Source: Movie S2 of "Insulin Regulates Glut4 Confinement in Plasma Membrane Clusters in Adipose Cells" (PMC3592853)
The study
The authors image the glucose transporter GLUT4 in adipose cells isolated from rat epididymal fat, with and without insulin. They tag GLUT4 with EOS, a protein that switches from green to red fluorescence after 405 nm light, so that small numbers of molecules can be followed by TIRF and single-molecule (FPALM) microscopy.

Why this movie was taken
It is part of the basic description of how the GLUT4-EOS signal behaves. Living cells co-express HA-GLUT4-EOS and tubulin-GFP. Left panel, green: tubulin-GFP (microtubules) in conventional TIRF; unswitched EOS is also green. Middle panel, red: GLUT4-EOS activated in wide-field mode, which can switch on GLUT4 inside the cell as well as at the plasma membrane. Right panel: the two merged, with the clock. Frames are 1 s apart, from 0 to 59 s. Scale bar 2 µm. Whether insulin was present is not stated for this movie.

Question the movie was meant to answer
How do the red GLUT4-EOS signals behave over about one minute, and how do their positions relate, if at all, to the green microtubules?

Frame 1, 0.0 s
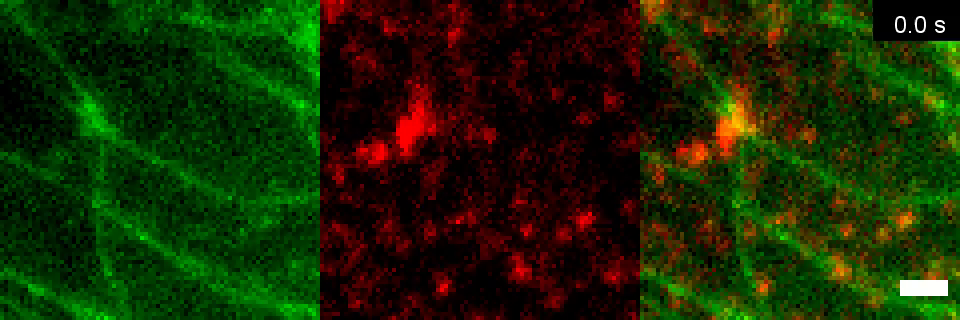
The rat adipose cell keeps most of its GLUT4 inside when insulin is low, cycling it through endosomes and small storage vesicles. Other work shows that insulin speeds delivery and fusion of these vesicles at the plasma membrane, raising glucose uptake, and that microtubules beneath the membrane can carry GLUT4 vesicles over long distances. A large lipid droplet fills the cell, so this traffic runs through a thin cytoplasmic layer that TIRF samples well. The movie asks whether GLUT4 structures move, and whether they do so along the tubulin-GFP tracks.

At the start, the microtubules form a sparse network of long, gently curved fibres that cross or meet. GLUT4-EOS marks two kinds of structure: many small, dim puncta, probably single vesicles or membrane clusters, and a much brighter, elongated body about 2 µm long with a smaller one beside it. The large body sits against a microtubule junction and is probably an endosomal or other intracellular store, since wide-field activation also switches on internal GLUT4. Unswitched EOS may add to the tubulin signal at that junction. Several puncta lie on microtubules and others lie between them, but one frame cannot separate attachment from chance overlap. Insulin status is unstated, so I cannot call this basal or stimulated.

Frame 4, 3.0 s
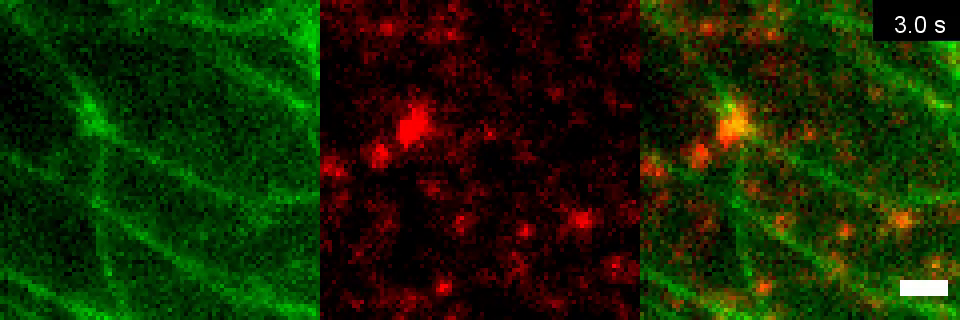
Over these three seconds the adipose cell holds part of its GLUT4 in place while the rest changes from one second to the next. Three puncta in the lower half stay put: one lies beside the thin branch running down from the junction, while another sits in a gap between fibres, so a microtubule is not evidently needed to hold GLUT4 still. These are probably tethered vesicles or membrane clusters. A punctum on the long lower microtubule dims within the first second, returns at 2 s as a longer patch, and dims again at 3 s. That recovery argues against bleaching or full dispersal and suits a structure moving in and out of the TIRF layer, or small vesicles replacing each other at one site.

The store at the junction is briefly joined to its smaller neighbour at 1 s, then loses its narrow upper extension by 2 s and becomes more compact, as a tubular endosome might by retracting or tilting. The microtubules look steady, but each tubulin view is smoothed over about ten seconds, so brief movement of the tracks cannot be excluded as a cause. Many faint puncta cannot be followed between frames: a vesicle moving a micrometre or more per second would be hard to link here.

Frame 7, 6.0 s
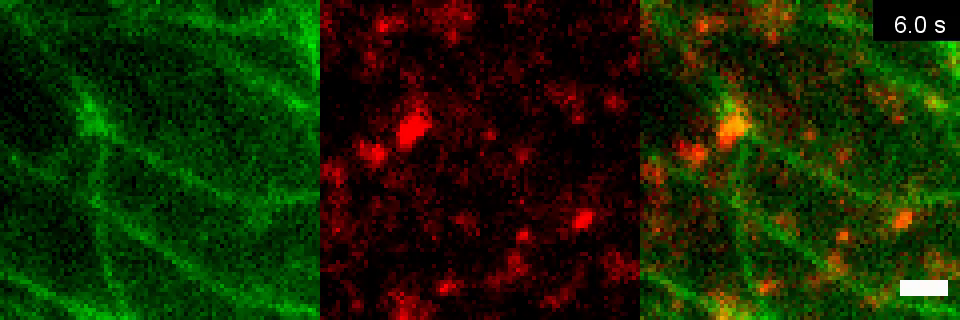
The adipose cell keeps its brightest GLUT4 structures anchored while their shape and dimmer neighbours change. The three steady puncta in the lower half have now stayed within a few tenths of a micrometre for six seconds, including the one in the gap between fibres, which favours tethering over transport.

Along the long lower microtubule, one punctum dims by 4 s while the flickering patch about 3 µm further along brightens again. A vesicle probably did not carry GLUT4 between them: the patch is the site that was bright at 0 and 2 s, the first site never fully empties, and no intermediate position appears. Vesicles moving into or out of the TIRF layer would fit equally well.

The store at the junction lengthens at 5 s and is compact again at 6 s, so I would no longer read its earlier shortening as lasting retraction. Its smaller neighbour spreads slightly away from it, perhaps as a flexible endosome or several unresolved vesicles. The microtubules hold their layout, but their ten-second smoothing means this does not rule out brief track movements.

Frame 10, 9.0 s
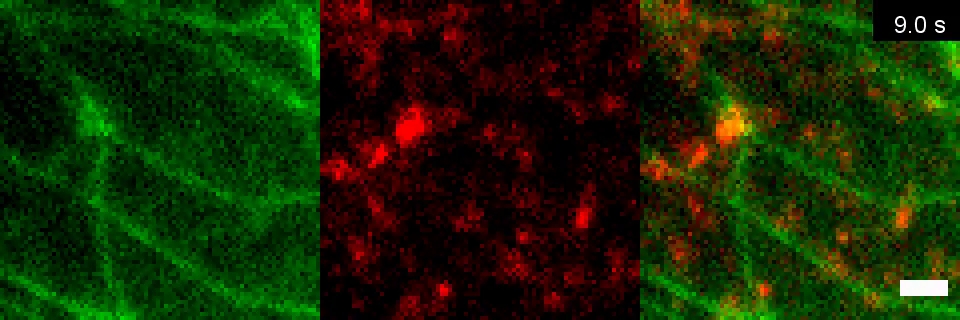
The adipose cell keeps its main GLUT4 sites in place, with no sustained transport visible. The store at the junction holds its position through nine seconds. Its smaller neighbour gathers into a compact spot at 7 s, is nearly joined to the store by weak signal at 8 s, and is separate and narrower again at 9 s. This weakens my earlier reading that it was spreading away; a flexible tubule or vesicles jostling on a tether fits better, and the brief bridge does not establish fusion or exchange.

The three lower puncta also remain, though the middle one is dimmer and the rightmost is stretched by 9 s, perhaps by a second vesicle coming alongside. To the left of the thin microtubule branch, faint GLUT4 spots appear in changing places, mostly between visible fibres. They could be vesicles dipping into the TIRF layer, but I cannot link them into a path. The microtubules keep their layout.

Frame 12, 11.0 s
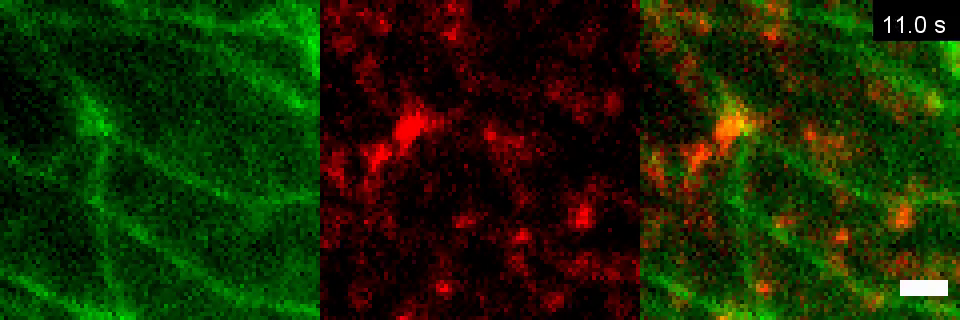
The adipose cell still holds its main GLUT4 sites in place, but the signal at several of them drops and returns within two seconds. The rightmost lower punctum fades to a diffuse patch at 10 s and is bright again at 11 s in the same spot. A weaker one beside the long lower microtubule nearly vanishes, then reappears as a compact spot. Bleaching or full fusion and dispersal would not readily give such recovery. Tethered vesicles bobbing in the steep TIRF field would, as would a replacement vesicle arriving or a slight focus shift, since the middle punctum also brightens at 11 s. The rightmost punctum's stretch at 9 s did not last, so a vesicle docking alongside now seems less likely.

The store at the junction keeps its place and gains short, weak extensions by 11 s, within its earlier flicker. The microtubules keep their layout, and no GLUT4 structure makes a traceable run along them.

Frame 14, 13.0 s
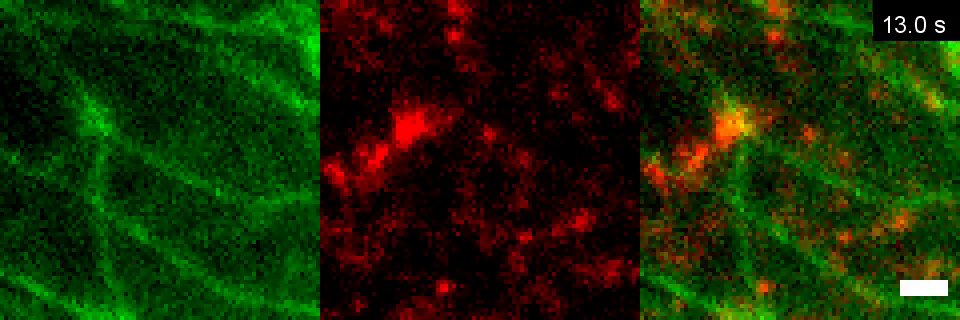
The adipose cell keeps its main GLUT4 sites anchored, while weak signal forms between some of them. The rightmost lower punctum grows a tail at 12 s, and by 13 s a faint, broken line spans the roughly 2.5 µm to the middle punctum. The stretch at 9 s therefore had a sequel, and a flexible tubule coming into the TIRF layer, or several small vesicles, now seems as plausible as a single tethered vesicle. The line crosses the gap between two long microtubules, and neither punctum travels along it, so it is not evidence of track-based transport.

The store at the junction, its smaller neighbour and a brightening spot farther out now form an uneven chain, perhaps one tubular endosome or clustered vesicles. The weak punctum beside the long lower microtubule is lost again, so its return at 11 s was brief. Near the upper right microtubule, a spot lengthens roughly along the fibre at 13 s, but one frame cannot show movement. The microtubules keep their layout.

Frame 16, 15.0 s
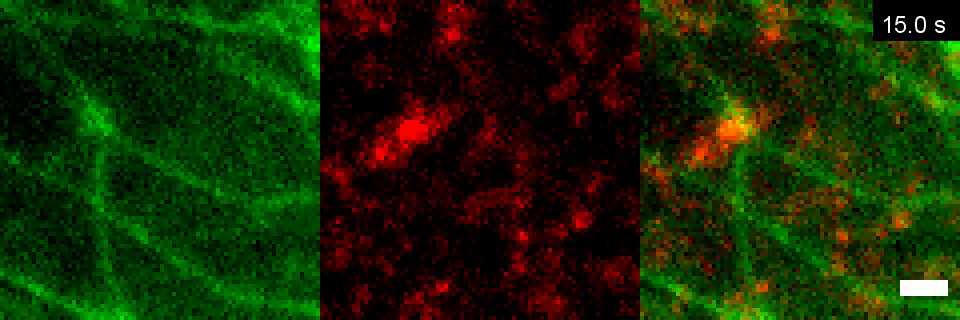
The adipose cell keeps its GLUT4 store and lower puncta anchored while the weak signal linking them is redistributed. Between the store at the junction and its smaller neighbour, the gap fills at 14 s and stays filled at 15 s, yet their spacing remains about 1.7 µm, so they did not move together. A flexible endosomal tubule settling closer to the membrane would do this, as would small vesicles crowding between them; exchange of GLUT4 is not shown. The outer spot dims and now looks detached, so the three-part chain at 13 s was probably not one lasting structure.

The faint line between the middle and rightmost lower puncta has largely broken up while both ends persist, which weakens the tubule idea there and favours passing vesicles. Near the upper right microtubule, the elongated spot shrinks, then turns diffuse without advancing along the fibre, so its shape at 13 s did not signal transport. A faint band appears in a gap between unmoving microtubules, too briefly to interpret.

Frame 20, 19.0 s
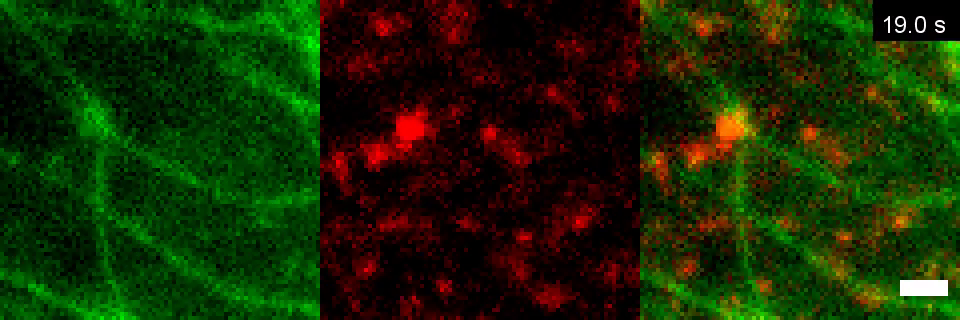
The adipose cell keeps its GLUT4 store at the junction while the smaller neighbour changes how strongly it shows. The neighbour brightens at 16 s with a narrow gap between them. The two look joined at 17 and 18 s, then by 19 s the neighbour is dimmer, only weak signal links them, and the store is rounder. Neither moves toward the other, so a flexible endosomal tubule tilting in and out of the TIRF layer fits better than transport. Transfer of GLUT4 into the store is possible, but its near-saturated signal cannot show it.

To the right of the store, a faint GLUT4 spot that has shown on and off since the start brightens by 18 s and sharpens by 19 s, with a tail roughly parallel to the neighbouring microtubule but about 1 µm to its side. A structure already held there probably moved closer to the membrane, or more vesicles gathered at it, away from any visible track; a fresh arrival is less likely. The band seen at 15 s gives way to a spot near its left end at 16 s, which then weakens in place. The three lower puncta remain anchored and the microtubules keep their layout.

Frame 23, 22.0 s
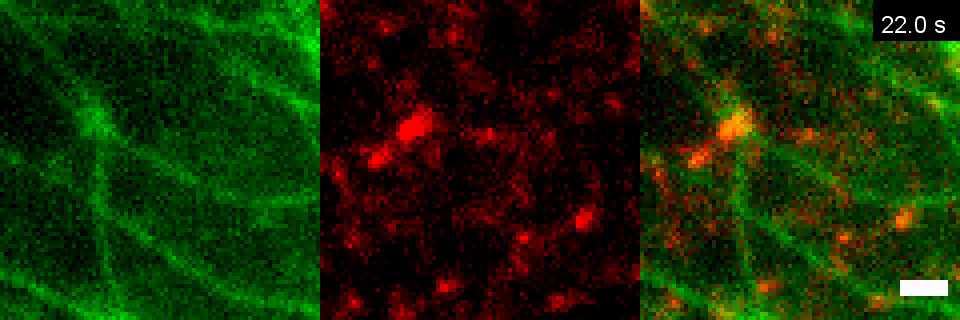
The adipose cell keeps its GLUT4 store and smaller neighbour apart at the junction even though they briefly look continuous again. At 20 s the store stretches and a bright bridge joins the two. By 21 s the bridge has lost about half its brightness, and at 22 s both are compact, still just under 2 µm apart. The pair has joined several times, most clearly at 1 s, 14 s and 17 s, and separates each time, which favours a flexible tubule or crowded vesicles moving within the TIRF layer over lasting fusion.

The faint line between the middle and rightmost lower puncta returns at 20 s and is mostly gone at 21 s. Its reappearance along the same path makes a persistent tubule more plausible than I allowed at 15 s, though vesicles using that gap would also fit. The rightmost punctum then brightens in place.

To the store's right, the GLUT4 spot stays put but weakens by 22 s as its tail breaks up, without visible transport or a fusion burst. The microtubules keep their layout.

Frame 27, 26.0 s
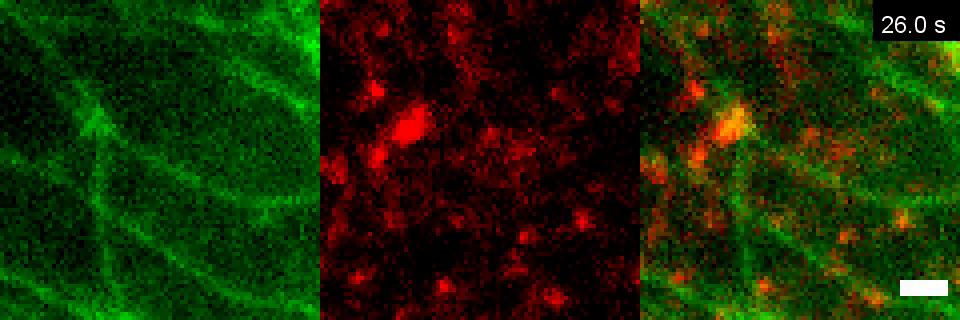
The adipose cell brings GLUT4 into view at a new site near its main store, which stays in place. A compact, bright punctum appears between 25 and 26 s about 2 µm from the store, on the upper-left side of the junction and within roughly half a micrometre of the microtubule entering there. It was probably a vesicle or endosomal tip entering the TIRF layer. It could have come along that fibre or budded from the store, but no intermediate position is seen, and the store does not visibly shrink.

The store's smaller neighbour brightens at 23 s, then narrows and regains a weak bridge by 25–26 s, continuing its flicker. The spot to the store's right stays in place at reduced brightness while faint, patchy signal spreads around it, so that GLUT4 site persists rather than fusing and dispersing.

The middle lower punctum is joined at 25 s by a short curved line to a spot near the long lower microtubule, but they are separate again at 26 s. The rightmost punctum dims in place. The microtubules keep their layout.

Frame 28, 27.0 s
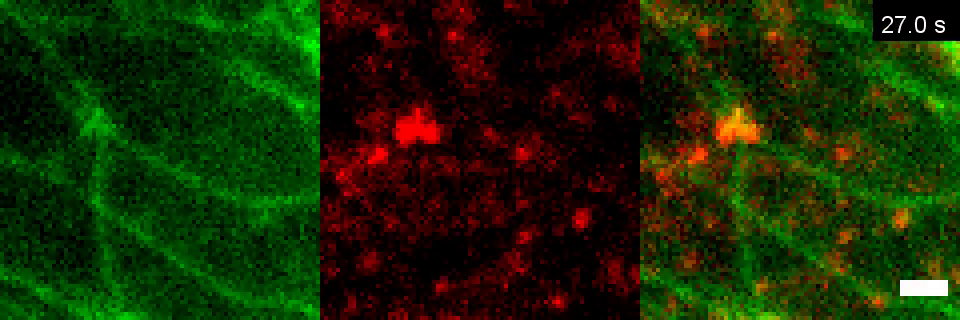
The adipose cell loses GLUT4 from the new site beside the junction within a second, so that structure was only a brief visitor, not a newly anchored one. The punctum seen at 26 s is gone without a surrounding halo, and the store now carries an equally compact, bright lobe on its lower-right side, about 3 µm from the lost punctum and at the start of the fibre that continues beyond the junction. One vesicle moving past the store along that line would explain both changes. Withdrawal of the punctum together with a flexible endosome rearranging in place would also fit, fusion and dispersal within one frame interval cannot be excluded, and a single step cannot decide.

The smaller neighbour stays put as its bridge to the store breaks again, while faint signal now runs outward from it. To the store's right, a compact spot emerges from patchy signal about 1 µm from the nearest visible microtubule. The leftmost lower punctum dims and gains a faint trail toward the long lower microtubule, too weak to call transport. The microtubules keep their layout.

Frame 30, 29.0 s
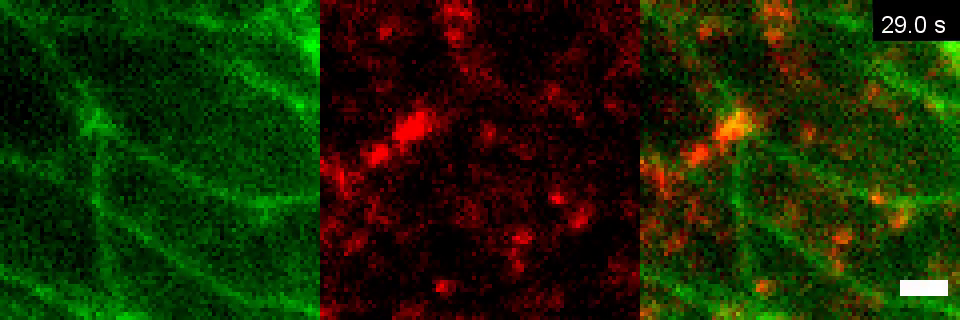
The adipose cell now shows strong evidence of GLUT4 transport along a microtubule. The store's lower-right lobe is reduced by 28 s, when a bright punctum lies about 3.3 µm from the lobe's place, on the fibre running from the junction. By 29 s that site is empty and a smaller punctum lies on the same fibre about 2.5 µm farther along. The punctum seen at 26 s on the other side of the junction fits the same course: four successive positions, 2.5–3.3 µm apart, lie along the line that enters the junction and leaves toward the crossing. A motor-driven vesicle or tubular fragment passing the store would explain this order and direction, so I would no longer favour withdrawal at 26–27 s or rearrangement in place at 27 s.

The implied speed, about 3 µm/s, is fast, and one-second sampling leaves the linkage inferred. Budding from the store at 27 s and separate appearances in the TIRF layer remain possible. The spot to the store's right dims at 28 s but is not lost, so it is a poor source for so bright a carrier.

The smaller neighbour and three lower puncta stay anchored, with weak signal running from the neighbour to the outer spot at 29 s. The microtubules keep their layout, so only a minority of GLUT4 appears mobile along tracks.

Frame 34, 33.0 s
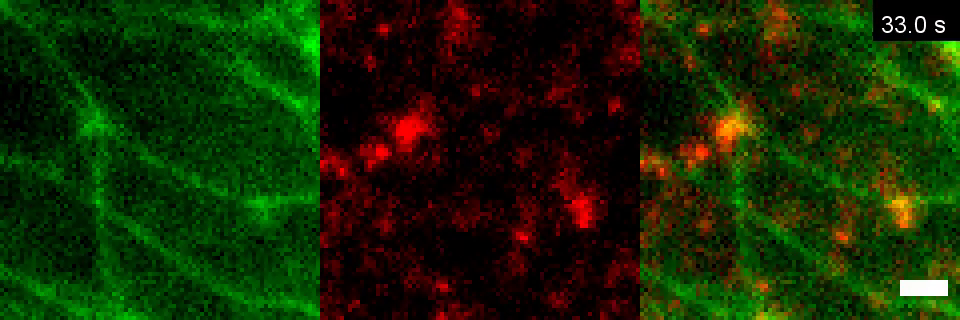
The adipose cell appears to pause the candidate GLUT4 carrier, then bring it toward the anchored rightmost lower punctum, which lies beside a microtubule crossing. The punctum that had arrived on the fibre from the junction stays in place from 29 to 31 s, so its fast run, if it was one, ended in a stop. By 32 s that site has lost its compact spot and a broad patch reaches to the anchored punctum. By 33 s a single brighter, elongated body sits there, about 1.2 µm on and beside the same fibre.

A paused vesicle resuming at roughly 0.6–1 µm/s would explain this and strengthens the case for transport along that track. Joining is not proof of membrane fusion: two unresolved vesicles would look alike, and withdrawal of one with brightening of the other remains possible.

The store and its neighbour stay put while their bridge flickers, and the microtubules keep their layout.

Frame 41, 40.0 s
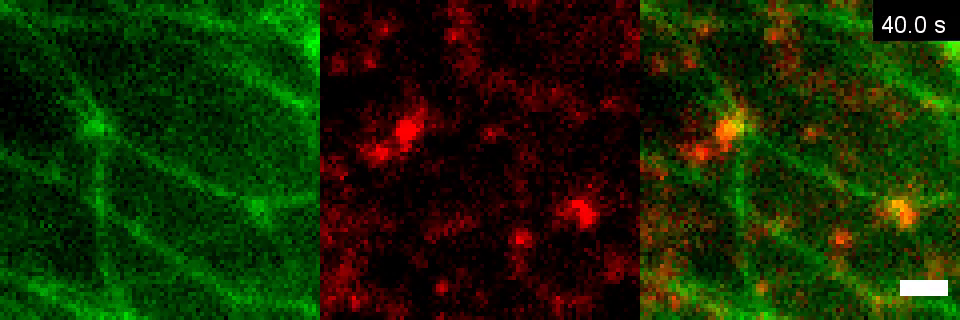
The adipose cell holds GLUT4 at the site the candidate carrier reached. The body beside the microtubule crossing stays bright within a few tenths of a micrometre through 40 s, changing from elongated to compact and then gaining a short side extension. The tubulin view also shows a brighter spot there than early in the movie, probably unswitched EOS brought with the carrier, although it is smoothed over about ten seconds and a local tubulin change is possible. A vesicle that had only paused might have moved on, so tethering or joining to the resident structure is more likely. No halo spreads, so full dispersal is not evident, but fusion that retains GLUT4 in a cluster, the usual kind in unstimulated adipocytes (PMC10600063), would look the same.

The store and its smaller neighbour keep their spacing while their bridge flickers, but the outer spot beyond them fades into weak signal, perhaps by leaving the TIRF layer. Weak signal reaches from the middle lower punctum toward the long lower microtubule at 35, 37 and 39 s, as it did at 25 s. A faint patch near that microtubule becomes a streak by 40 s, lying across the fibre, which argues against movement along it. The microtubules keep their layout and no new run is traceable, so the earlier one remains an exception.

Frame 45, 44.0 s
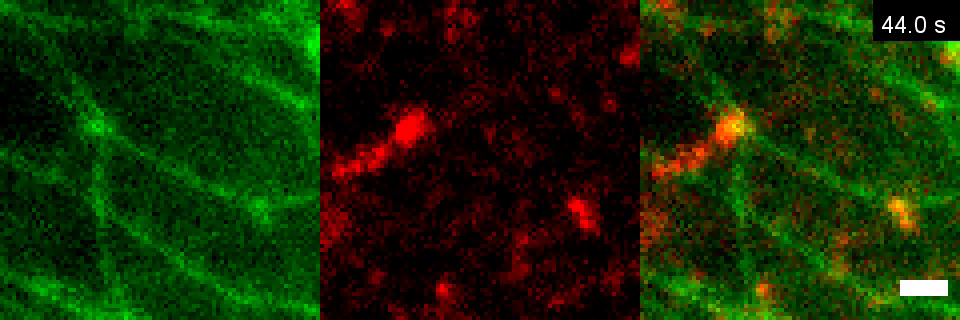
The adipose cell's main GLUT4 store now shows as one end of an almost continuous, slender structure. From 41 to 43 s the store and its smaller neighbour remain separate. At 44 s weak signal joins them and continues in a gentle curve about 2 µm beyond the neighbour, making the whole about 3.6 µm long. The neighbour keeps its place, so it did not travel outward. A tubular endosome settling into the TIRF layer would explain this, as would rapid outward growth or a row of unresolved vesicles. This makes the tubule idea I discounted at 15 s more plausible, though one frame cannot prove continuity.

Most of the structure crosses a gap without a visible microtubule; only its far end approaches another fibre. Tracks above the TIRF layer could still guide it. The body beside the microtubule crossing narrows in place, the middle lower punctum flickers and turns diffuse, and the leftmost one persists. The microtubules keep their layout.

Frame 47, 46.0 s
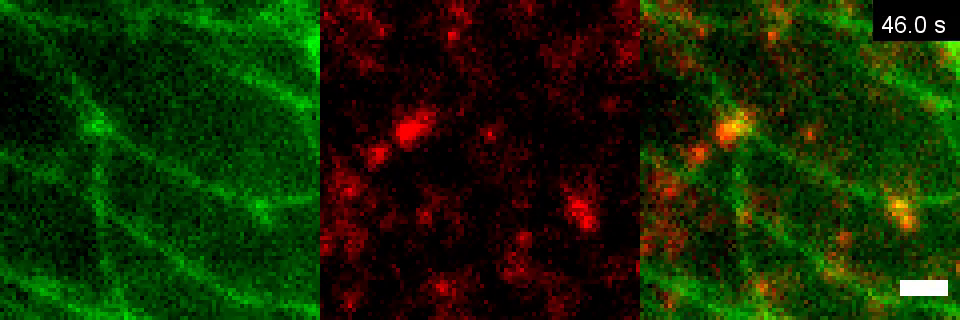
The adipose cell does not keep the long GLUT4 structure in view. At 45 s its outer half blurs into a broad, weak patch, and by 46 s that half is gone, leaving the store and a compact, separate neighbour at their usual places. A tubular endosome lifting out of the TIRF layer or breaking into vesicles would fit, as would a row of vesicles scattering. Release into the plasma membrane is less secure, because diffuse GLUT4 was already present nearby.

To the store's right, a streak at least 1.5 µm long appears at 45 s and only a spot at its near end remains at 46 s. It lies parallel to the microtubule but about 1 µm aside, at the site that brightened at 18–19 s and has shown weakly in many frames, which suggests a resident structure that sometimes extends a tubule, or an unseen track, rather than chance. A spot beside the thin branch is replaced by one on it, but one step cannot establish capture. The body at the crossing stays anchored, and the microtubules keep their layout.

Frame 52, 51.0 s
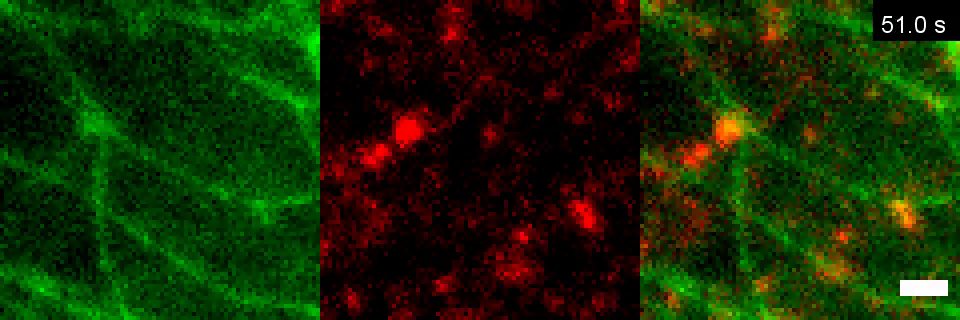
The adipose cell gives a second, weaker candidate for GLUT4 transport along a microtubule. The spot on the thin branch at 46 s is gone by 47 s, when an elongated spot lies about 1.8 µm farther along, on the long lower microtubule that meets the branch there. At 48 s that site is nearly empty, and the patch near the same fibre, about 2.8 µm on, doubles in brightness. A motor-driven vesicle would explain this sequence, so the spot I could not interpret at 46 s may have been loading onto the track. The carrier is much dimmer than the one at 28–31 s, however, and the patch has flickered at this site since the start, so arrival is insecure. The patch has dimmed by 49 s, joins the middle lower punctum at 50 s and is a broad patch at 51 s.

The main store becomes rounder. At 51 s a thin, faint line extends from it for over 3 µm across a gap without a visible microtubule, while the neighbour lengthens the opposite way. Both fit a tubular endosome settling into the TIRF layer, though the long line appears in only one frame. The body at the crossing stays anchored and the microtubules keep their layout.

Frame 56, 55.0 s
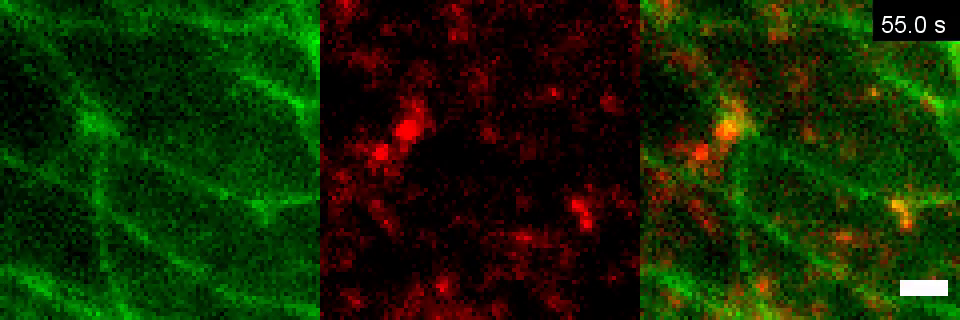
The adipose cell replaces one extension of its main GLUT4 store with another while the store stays at the junction. The thin line seen at 51 s is reduced to a stub and fragments by 52 s and is gone by 53 s. A faint, loop-like projection then emerges at 54 s and brightens at 55 s. It reaches about 1 µm beyond the store, with weaker signal farther out, into the gap beside the microtubule entering from the upper left. This supports a tubular endosome whose arms enter and leave the TIRF layer, or extend and retract; clustered vesicles could look similar. The neighbour dims and blurs, then is compact again at 55 s with a weak bridge.

The patch where the second candidate carrier seemed to arrive dims by 52 s and is faint by 55 s, back within the flicker this site has shown since the start, so nothing marks a lasting delivery there. A streak forms left of the thin branch at 54–55 s, away from visible microtubules, without advancing. The body at the crossing narrows and bends but stays anchored, and the microtubules keep their layout.

